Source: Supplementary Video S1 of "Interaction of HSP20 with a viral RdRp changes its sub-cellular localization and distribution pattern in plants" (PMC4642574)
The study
The authors examine the small heat shock protein HSP20 from rice (OsHSP20) and its Nicotiana benthamiana homologue (NbHSP20), asking where these proteins are in plant cells and how they relate to infection by Rice stripe virus.

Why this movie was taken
It belongs to the basic description of HSP20 expressed alone, without virus or viral protein. Epidermal cells of an N. benthamiana leaf were agroinfiltrated with HSP20 fused at its C terminus to GFP; related still images were taken 48 h after infiltration. Videos S1 and S2 cover OsHSP20-GFP and NbHSP20-GFP; this one is probably OsHSP20-GFP, judging only by order. Confocal microscopy: green is GFP, reporting the fusion protein; grey appears to be the transmitted-light image of the leaf. Single panel. The red circle is an added overlay, not part of the specimen. The printed clock runs from 0 to 2 min 0.52 s; some frames are duplicates. Scale bar 50 µm.

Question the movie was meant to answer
How is the GFP-tagged HSP20 distributed in these cells, and does its distribution change over time?

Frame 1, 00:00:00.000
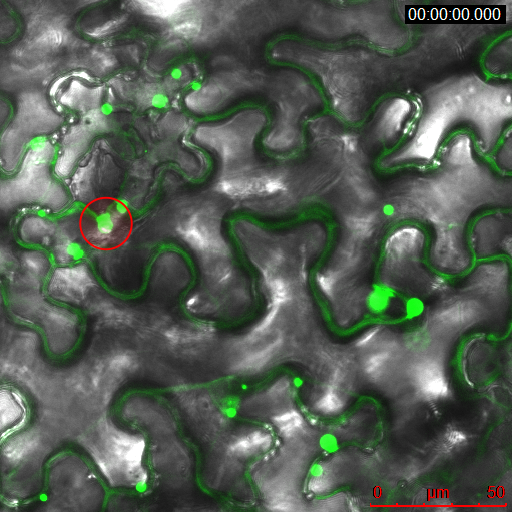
These are pavement cells of the leaf epidermis, whose lobes interlock like jigsaw pieces. In such cells a large vacuole presses most of the cytoplasm into a thin layer against the wall, with strands crossing between regions; actin and myosin normally stream organelles through both. HSP20 is a small heat shock protein. This family is known to form oligomers that hold unfolding proteins without using ATP, and during heat stress to gather into cytoplasmic granules. Here HSP20-GFP is expressed without virus, so the movie probes where the protein goes by itself and whether that pattern shifts over two minutes.

HSP20 already occupies two states: a dilute pool tracing the lobed cytoplasm, and compact, rounded bodies about 2–8 µm across, far brighter than their surroundings. The bodies sit in the peripheral cytoplasm or where strands meet, as in the circled one and the large pair joined by strands around a dark gap, probably vacuole. This suggests cytoplasmic assemblies, perhaps promoted by high expression; a single frame cannot say whether they are fluid, solid or mobile. A fainter round patch below the pair, and another beside a smaller body, could be nuclei, but without a nuclear marker that is a guess.

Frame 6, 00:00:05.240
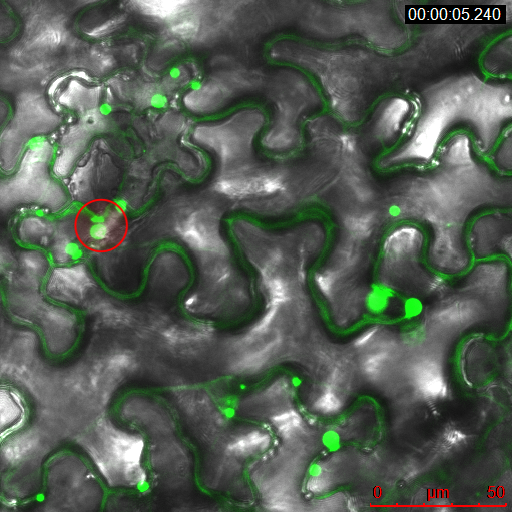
The HSP20 bodies prove mobile, and they move individually. One isolated body travels about 3 µm in 5 s (roughly 0.6 µm/s), the large body near the bottom cell lobe shifts about 2 µm, and several others hold their place apart from a slight drift of the whole leaf. Such uneven motion argues against specimen drift or free diffusion of bodies this large, and suggests transport or towing by moving cytoplasm, probably driven by actin and myosin, although neither is labelled.

At the circled strand junction, HSP20 goes from one continuous mass to a rounded body lying apart from a smaller cap still attached to the strands. The body may have pulled away from the cap, or two touching structures may have turned so that a gap appears; one optical plane cannot distinguish fission from rearrangement. The cytoplasmic pool keeps its overall pattern. The faint patch below the large pair shifts and changes outline, which weakens the nucleus guess and fits a moving pocket of cytoplasm as well.

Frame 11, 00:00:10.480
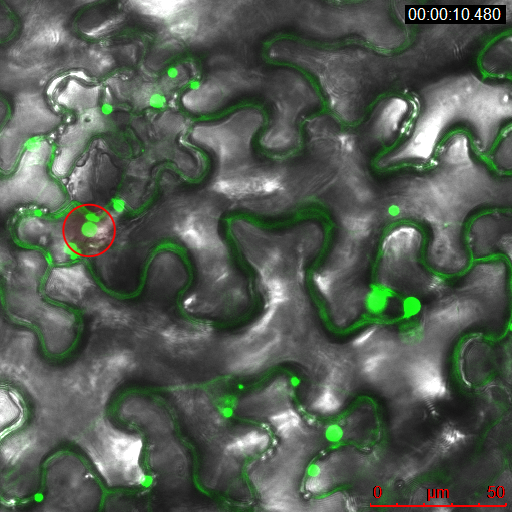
HSP20 bodies keep moving on separate paths. After allowing for a common leaf drift of about half a micron, the circled body moves 2–3 µm in 5 s, roughly 0.5 µm/s. The large body in the lower cell lobe and a small one at a wall junction in the lower-left cell, far from it, each move nearly 3 µm, while the large pair and several others stay put. Bodies moving in different directions beside anchored ones fit local cytoplasmic streaming, probably actin–myosin driven, with the stationary ones perhaps lodged in quieter cytoplasm.

The circled body and its cap shift in the same direction and end up almost touching. This weakens the idea of fission in the last note: they behave more like neighbours carried along together, though contact in one plane does not show fusion. The large lower body lifts off the wall cytoplasm and becomes a smooth disc about 7 µm wide, leaving a thin bright strip of HSP20 on the wall where its side bulge had been. The bulge was therefore probably wall cytoplasm gathered at the contact, not a part of the body. The dilute HSP20 pool is unchanged, so over these seconds bodies relocate without visible exchange with it.

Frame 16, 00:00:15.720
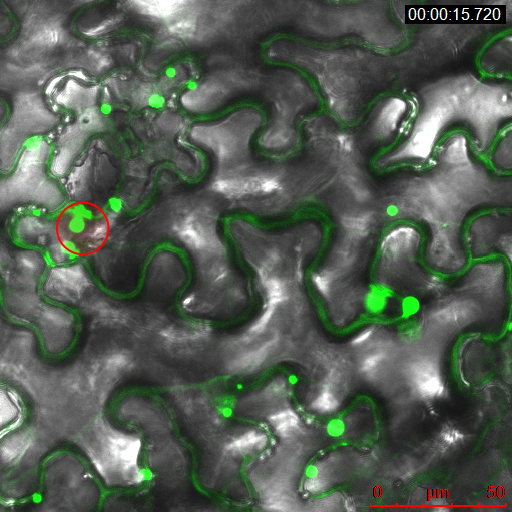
The circled HSP20 body speeds up and reaches the cytoplasm bordering its cell lobe. Relative to its steadier neighbours, which share a leaf drift of about 0.6 µm, it moves roughly 4 µm in 5 s (about 0.8 µm/s), and its cap goes with it. That is still compatible with actin–myosin streaming, probably along the strand they share. The body now joins the cap and the strand-side HSP20 through a broad neck, while its far side stays round. This could be the start of coalescence or two assemblies overlapping in depth. Having looked continuous, then separate, then continuous again, they may simply touch reversibly, so neither fission nor fusion is established.

The large body in the lower lobe and the small one at the wall junction each travel another 2.5 µm or so, so their motion is sustained, not a single jolt. The large pair stays anchored, and the dilute HSP20 pool keeps its pattern.

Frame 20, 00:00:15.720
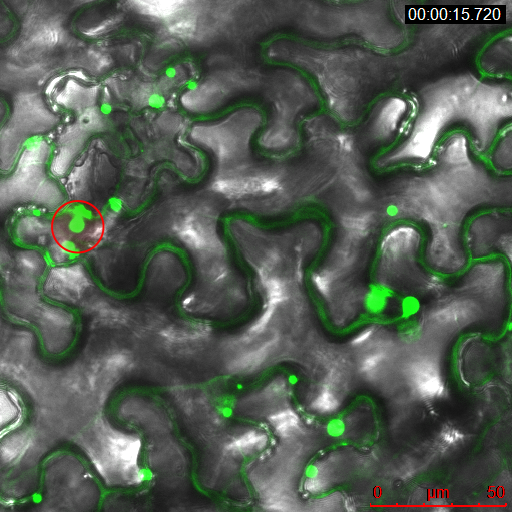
The HSP20 bodies and the dilute pool show no change, because this is the same recorded moment shown again: the clock still reads 15.720 s, and every body, strand and wall matches. Only the added circle has shifted, re-centring on the body it follows, so its movement says nothing about transport. The stillness here is therefore not a pause in streaming, and the frame adds no evidence on whether the circled body and its cap are fusing or only touching. The neck between them still has to be tested at the next real time point: a lasting, widening neck that rounds up would favour liquid-like coalescence, while renewed separation would favour reversible contact or overlap in depth.

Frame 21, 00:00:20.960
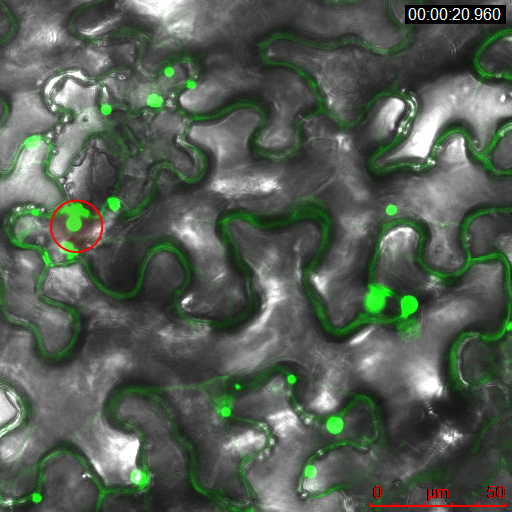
The circled HSP20 body slows sharply as it settles against the cytoplasm at its lobe's edge. Allowing for about 0.5 µm of leaf drift, it moves only about 1 µm in 5 s (0.2 µm/s, against 0.8 before), probably because it has left the faster stream or is held by its contact. Its neck with the cap persists, so contact is more than momentary. But the pair keeps a mushroom outline instead of rounding into one body, which leaves slow coalescence, sticking and overlap in depth all possible.

The large body in the lower lobe also slows to about 0.2 µm/s. The small body at the wall junction of the lower-left cell still shifts roughly 2.5 µm, now turning back along its wall, and loses its compact outline: it becomes a broader, paler disc beside a bright crescent of wall cytoplasm. It may be spreading, or tilting out of the focal plane. Slowing and transport thus coexist, as expected if streaming varies locally.

The large pair stays anchored, one member tapering into its strand, and the dilute pool looks unchanged. The faint patch below the pair now holds its position and round shape, so a nucleus remains possible.

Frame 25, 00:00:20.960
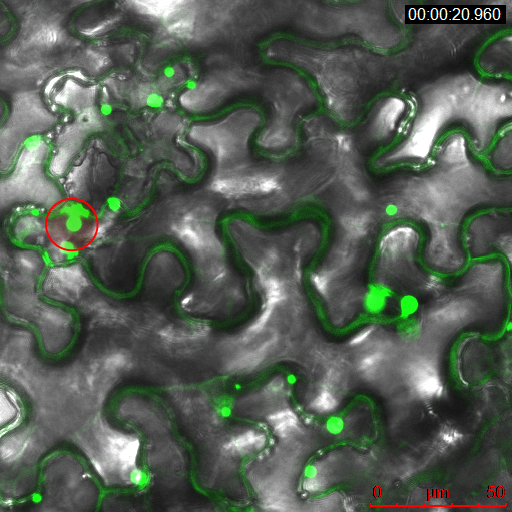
The HSP20 bodies and the dilute cytoplasmic pool do not change here, because this is the same recorded moment: the clock still reads 20.960 s, and the bodies, strands and lobed outlines all match. Only the added circle has moved, so nothing can be inferred about transport.

The slowdown of the circled body therefore still rests on one real interval, from 15.720 to 20.960 s, and this repeat does not extend it into a stop. Nor does it lengthen the time that body and cap have been seen joined. The next real time point should help show whether the body is held at the lobe edge or only paused before the cytoplasm carries it on. If it leaves with the cap still attached, that would favour a physical link; if it leaves alone, loose contact or overlap in depth.

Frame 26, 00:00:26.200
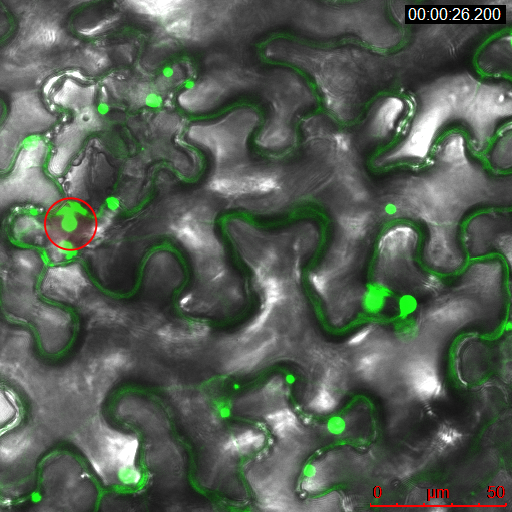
The circled HSP20 body stays joined to its cap and creeps along the lobe edge, about 1.2 µm in 5 s beyond a half-micron leaf drift (0.25 µm/s). It is therefore neither fully halted nor carried away. The contact has now lasted about 10 s without the neck thickening; if anything the neck is more distinct. Such persistence makes a chance brush less likely and a sticky or tethered link more so, while the lack of rounding argues against rapid, liquid-like coalescence. Overlap in depth remains possible.

Faster transport continues elsewhere. In the lower-left cell the small body, now a pale disc about 8 µm wide, moves another 3 µm or so (about 0.6 µm/s) away from its corner, while bright HSP20 spreads along the wall cytoplasm beside it. The two shift the same way, as if a pocket of cytoplasm carried both. The lower-lobe body still creeps and the large pair stays anchored, consistent with local streaming. The dilute pool is broadly unchanged, and the faint patch below the pair keeps its place and its 8–10 µm size, so a nucleus is still neither shown nor excluded.

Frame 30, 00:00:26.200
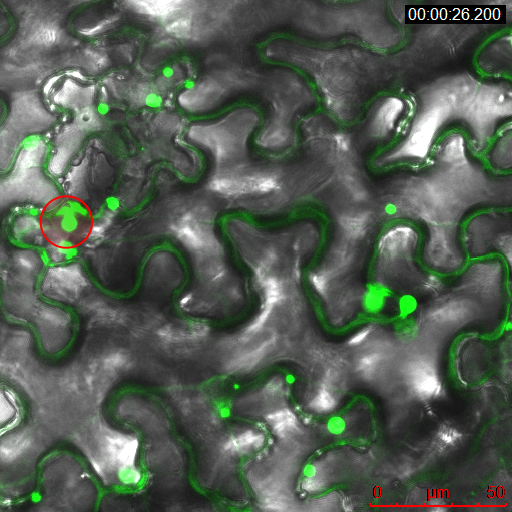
The HSP20 bodies and the dilute cytoplasmic pool do not change here, because this is the same recorded moment: the clock still reads 26.200 s, and every body, strand and lobed outline matches. Only the added circle has moved, so the circled body has neither stopped nor been released.

The link between that body and its cap therefore still rests on three real time points, at 15.720, 20.960 and 26.200 s. With about 5 s between them, a brief parting and rejoining, like the change seen early in the movie, could have gone unrecorded. "Lasting about 10 s" in the last note is thus better read as "joined each time it was sampled". A sticky or tethered contact remains a reasonable guess, and overlap in depth is not excluded.

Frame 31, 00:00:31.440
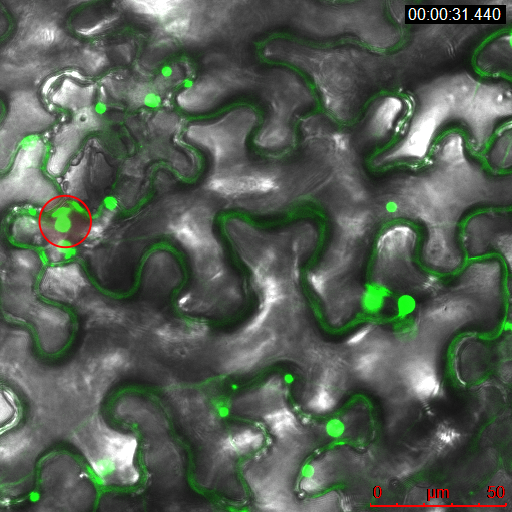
The circled HSP20 body moves off along its lobe edge and takes its cap with it, about 2 µm in 5 s beyond a half-micron leaf drift (0.4 µm/s). The cap instead parts from the strand-side HSP20 to which it had been joined, opening a clear gap. Body and cap travelling as a unit favours a sticky or tethered link between them, although a shared stream could also carry two overlapping assemblies. Their constricted neck still does not round up, so rapid liquid-like coalescence remains unlikely.

In the lower-left cell, the pale disc that grew out of the small wall-junction body leaves its corner, and a similar patch appears about 9 µm along the same lobe, with the brighter wall cytoplasm shifting the same way. If it is the same material, it moved at roughly 1.7 µm/s, the fastest transport so far, consistent with streaming of a cytoplasmic pocket, probably driven by actin and myosin. A once-compact body would then have become a loose, mobile patch within about 15 s, or have moved partly out of focus. The large lower-lobe body still creeps, and the large pair stays anchored.

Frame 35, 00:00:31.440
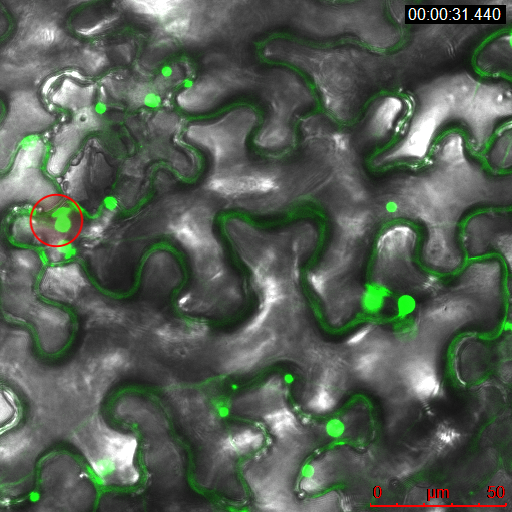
The HSP20 bodies and the dilute cytoplasmic pool do not change here, because this is the same recorded moment: the clock still reads 31.440 s, and every body, strand and lobed outline matches. Only the added circle has moved, so the circled body has neither advanced nor paused.

Two readings from the last note therefore still rest on a single real interval. The cap's parting from the strand-side HSP20 has been seen at only one time point, so it could be a lasting separation, a brief gap or a change in depth. The 1.7 µm/s estimate for the lower-left patch likewise assumes that the patch that vanished and the one that appeared are the same material. If that patch keeps moving along the lobe at the next real time point, streaming of a cytoplasmic pocket gains support; if it stays put, a change in local depth or two separate patches become more likely.

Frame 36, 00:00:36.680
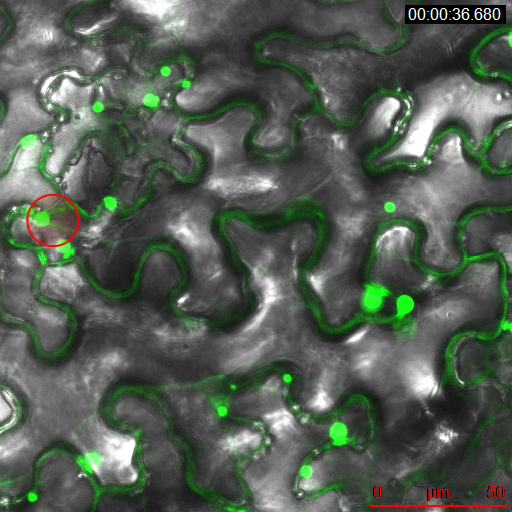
The circled HSP20 body makes its longest run so far: a round body of matching size now sits about 7 µm along the lobe beyond a half-micron leaf drift. If it is the same body, it averaged roughly 1.4 µm/s, against 0.4 before. It now lies where diffuse HSP20 strands converge, which fits renewed streaming, probably driven by actin and myosin.

The cap is no longer distinct. It covered at least as much area as the body itself just before, yet the body's round part keeps its width of about 5 µm, so simple absorption is unlikely. The cap has probably thinned back into the strand and wall cytoplasm or left the plane, which makes it look like a temporary gathering of HSP20 at the contact. The tether remains unproven.

The lower-left patch shifts about 5 µm along its wall with the bright cytoplasm there (about 1 µm/s), supporting a mobile cytoplasmic pocket. The lower-lobe body speeds up to about 0.5 µm/s and now touches the wall cytoplasm through a bright base. The large pair stays anchored.

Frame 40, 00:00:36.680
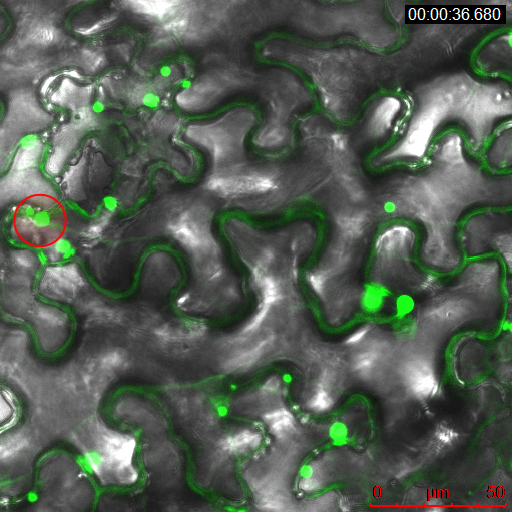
The HSP20 bodies and the dilute cytoplasmic pool do not change here, because this is the same recorded moment: the clock still reads 36.680 s, and only the added circle has moved. Its rim had been covering parts of this lobe, however, and HSP20 can now be seen more fully on both sides of the circled body.

A smaller HSP20 body, roughly 3 µm wide, lies just beyond the circled one, toward the lobe tip. It is a resident of the tip rather than the former cap: a body of this size has held that spot, to within about a micron, since the earlier time points. The circled body has therefore been carried toward a neighbour that does not move.

The HSP20 at the wall junction also includes a rounded body about 5 µm across, similar in size to the circled one. It too has been there since the start, so it is not a candidate for the body that ran. With no new body left behind, the identity of the 7 µm run is reasonably secure.

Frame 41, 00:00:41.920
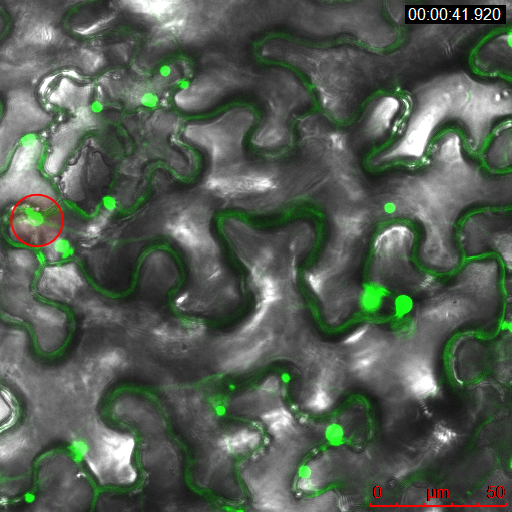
The circled HSP20 body slows to about 0.4 µm/s and runs up against the smaller body at the lobe tip, which moves little beyond the leaf drift of about half a micron. The two, apart at 36.680 s, now form one elongated mass. Cytoplasmic flow has probably pushed the larger body onto a partner lodged in quieter cytoplasm. Whether they are fusing, touching or overlapping in depth depends on whether the mass rounds up.

The lower-left HSP20 patch advances another 5 µm along its wall (about 1 µm/s), gathering into a compact mass at the bend while the wall cytoplasm behind it dims. Another step in the same direction strengthens the case for a streaming cytoplasmic pocket over separate patches. The lower-lobe body slows to about 0.2 µm/s, while the small body below it stays where it has been since the start. The large pair stays anchored, and the dilute pool is unchanged.

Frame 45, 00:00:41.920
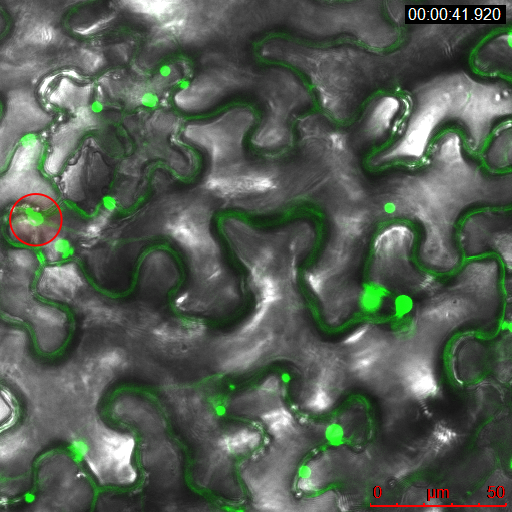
The HSP20 bodies and the dilute cytoplasmic pool do not change here, because this is the same recorded moment: the clock still reads 41.920 s, and only the added circle has moved. The circled body has therefore not come to rest against its smaller partner.

Their contact has been sampled only once since they were last seen apart. The joined mass is still elongated and uneven in outline, as expected soon after two bodies touch, so it cannot yet separate early coalescence from sticking or overlap in depth. Faint HSP20 strands run from this mass back into the cell, so it still lies on a possible streaming route and could be carried off again. At the next real time point, rounding into one larger body would favour fusion, and a clean parting would favour reversible contact. A lasting elongated shape would fit sticky, slowly relaxing assemblies, or continued overlap.

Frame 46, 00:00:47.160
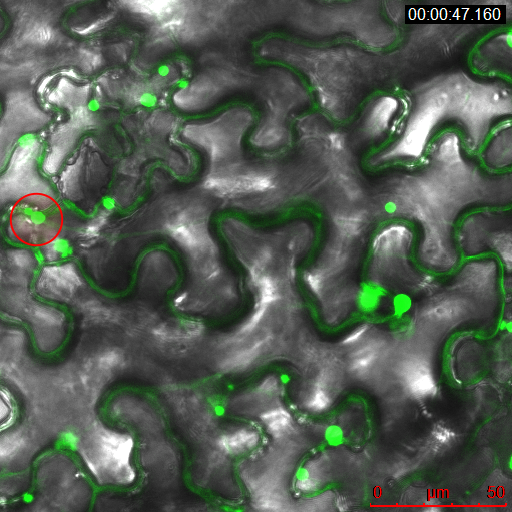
The circled HSP20 body backs away from its smaller partner instead of fusing with it. After about 0.4 µm of leaf drift is allowed for, it retreats roughly 1.5 µm (0.3 µm/s), while the partner hardly moves. The elongated mass resolves into two unequal rounded bodies, at most narrowly joined. Reversible contact, or an earlier overlap in depth, now fits better than coalescence. The retreat suggests that flow here is weak or changing direction, although a pull from a strand could do the same.

The lower-left HSP20 patch moves another 5 µm or so (about 1 µm/s), leaving the wall bend, so its gathering there was not an arrest. It becomes more diffuse, which suggests a deformable cytoplasmic pocket spreading or tilting out of the plane rather than a solid body.

The large lower-lobe body and the small one below it only creep, at about 0.2 µm/s. The large pair stays anchored and the dilute pool keeps its pattern, so HSP20 is still being moved about without visibly changing state.

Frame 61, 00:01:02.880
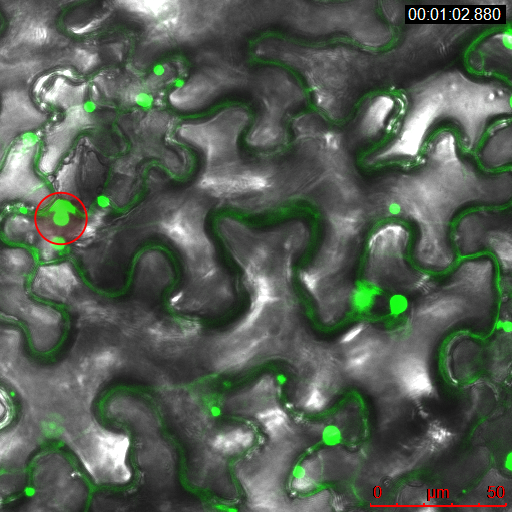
The circled HSP20 body reverses course, leaving its smaller partner and travelling back toward the strand junction where it began. Relative to steady neighbours, which share about 1.5 µm of leaf drift, it covers roughly 10 µm in 15.7 s, at 0.5–0.8 µm/s throughout, and still has about 10 µm to go. The partner stays at the lobe tip, so their contact was reversible, whether true touching or overlap. A sustained return suggests a reversed or different local stream, probably actin–myosin driven. A thin HSP20 strand runs from this lobe right across the cell to a distant one, brightest at 52.400 s and fading by 62.880 s: a visible transvacuolar route.

In the last 5 s a thin HSP20 band beside the body is replaced by a broad, bright cap, recreating the mushroom outline at the place where it was seen earlier. The cap probably gathers from strand and wall cytoplasm or arrives from another depth.

The lower-left patch fades early, then drifts on more slowly as a pale, round area with a ring and a central spot. It is probably leaving the focal plane, and could be cytoplasm around a nucleus. The large pair stays anchored.

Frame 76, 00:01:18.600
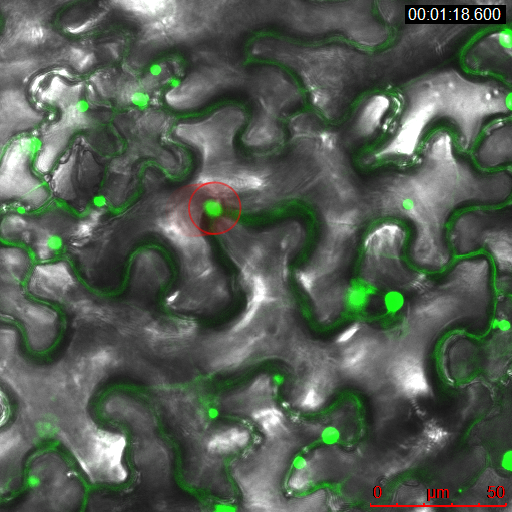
The circled HSP20 body first returns to its original strand junction at 68.120 s, angular and drawn toward attached strands much as at the start, then crosses the cell at accelerating speed. After leaf drift is allowed for, its successive 5 s steps are about 9, 15 and 34 µm, or 1.8, 2.9 and over 6 µm/s. Identity over the last gap rests on its similar size, its vanishing from the old site and the previously empty arrival site beside the wall cytoplasm of a distant lobe. Such a run is far too fast and directed for diffusion. It exceeds mean streaming speeds reported for this species, about 3 µm/s for the fastest compartment and 0.6–1.5 µm/s for organelles (PMC4591342), but is within the 7 µm/s of a tobacco myosin XI (PMC3437519). The body is probably carried along a transvacuolar strand like the one that joined these lobes earlier; only a faint HSP20 trace now lies along its path.

It becomes round with a thin tail, and the broad cap does not travel with it, so the mushroom was a temporary gathering of HSP20. The small partner stays at its lobe tip, and the round body at the wall junction stays near its wall. A lone body in the cell's far part moves about 7 µm. The large pair keeps its place, but the bright core of one member is shrinking.

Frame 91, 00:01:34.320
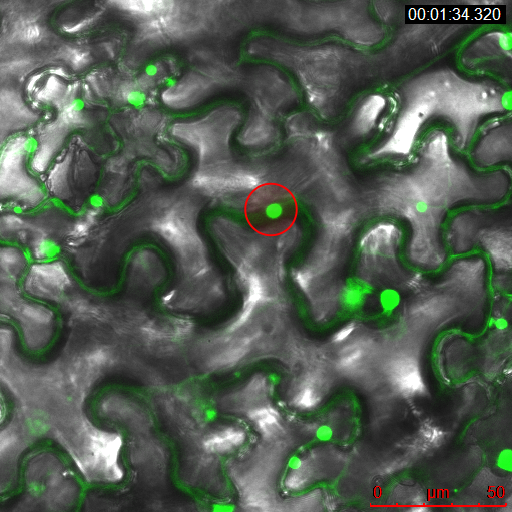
The circled HSP20 body makes one more fast run and then almost stops. Allowing for about half a micron of leaf drift per time point, it covers roughly 22 µm in the first 5 s (over 4 µm/s), then only about 1.3 µm and 0.5 µm in the next two intervals. A body of matching size leaves the old site as one appears in a previously empty stretch, so identity is likely. Its path follows the HSP20-bearing cytoplasm lining the cell wall. A peripheral streaming lane therefore explains this run, and no transvacuolar strand is needed for it. It probably lost its actin–myosin drive or lodged against the wall layer.

Transport is just as intermittent elsewhere: a lone body to the right peaks near 0.9 µm/s in the middle interval, then halts. The pale lower-left patch becomes a faint ring, still compatible with cytoplasm around a nucleus. The circled body remains compact and round, so long transport does not visibly disperse its HSP20.

One member of the large pair keeps losing its bright core while its partner widens to about 8 µm, and bodies in the lower-middle and lower-left cells blur or shrink as well. Such changes in unconnected cells suggest a slow shift of the focal plane more than HSP20 passing between the pair.

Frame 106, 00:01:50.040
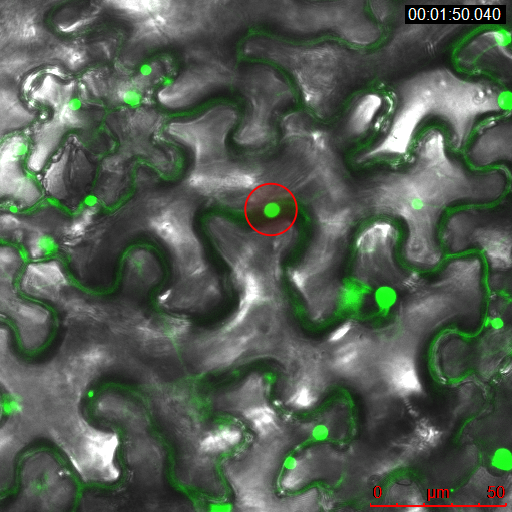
The circled HSP20 body stays parked in the peripheral cytoplasm: after about 1.5 µm of leaf drift is allowed for, it moves less than 1 µm in 15.7 s. It has probably left the stream or lodged against the wall layer, and stays compact.

Streaming persists in other cells, so this stop is local. In the lower-left cell, a small HSP20 body reaches the wall cytoplasm at about 1.1 then 0.6 µm/s, then halts. The nearby faint ring barely moves, runs about 7 µm in the middle interval (1.4 µm/s), then slows. It re-forms as bright, irregular clumps, which suggests that much of its earlier fading was loss of focus; losing the ring shape weakens, but does not exclude, cytoplasm around a nucleus.

In the lower-middle cell, a compact body that had already been shrinking slides along the diffuse HSP20, blurs and disappears, which could be exit from the plane or dispersal. A thin HSP20 strand above it becomes clearer, a possible transvacuolar route. The large pair keeps its place, but one member's bright core shrinks by about half while the other widens to about 8.5 µm, again as expected if the focal plane is slowly shifting.

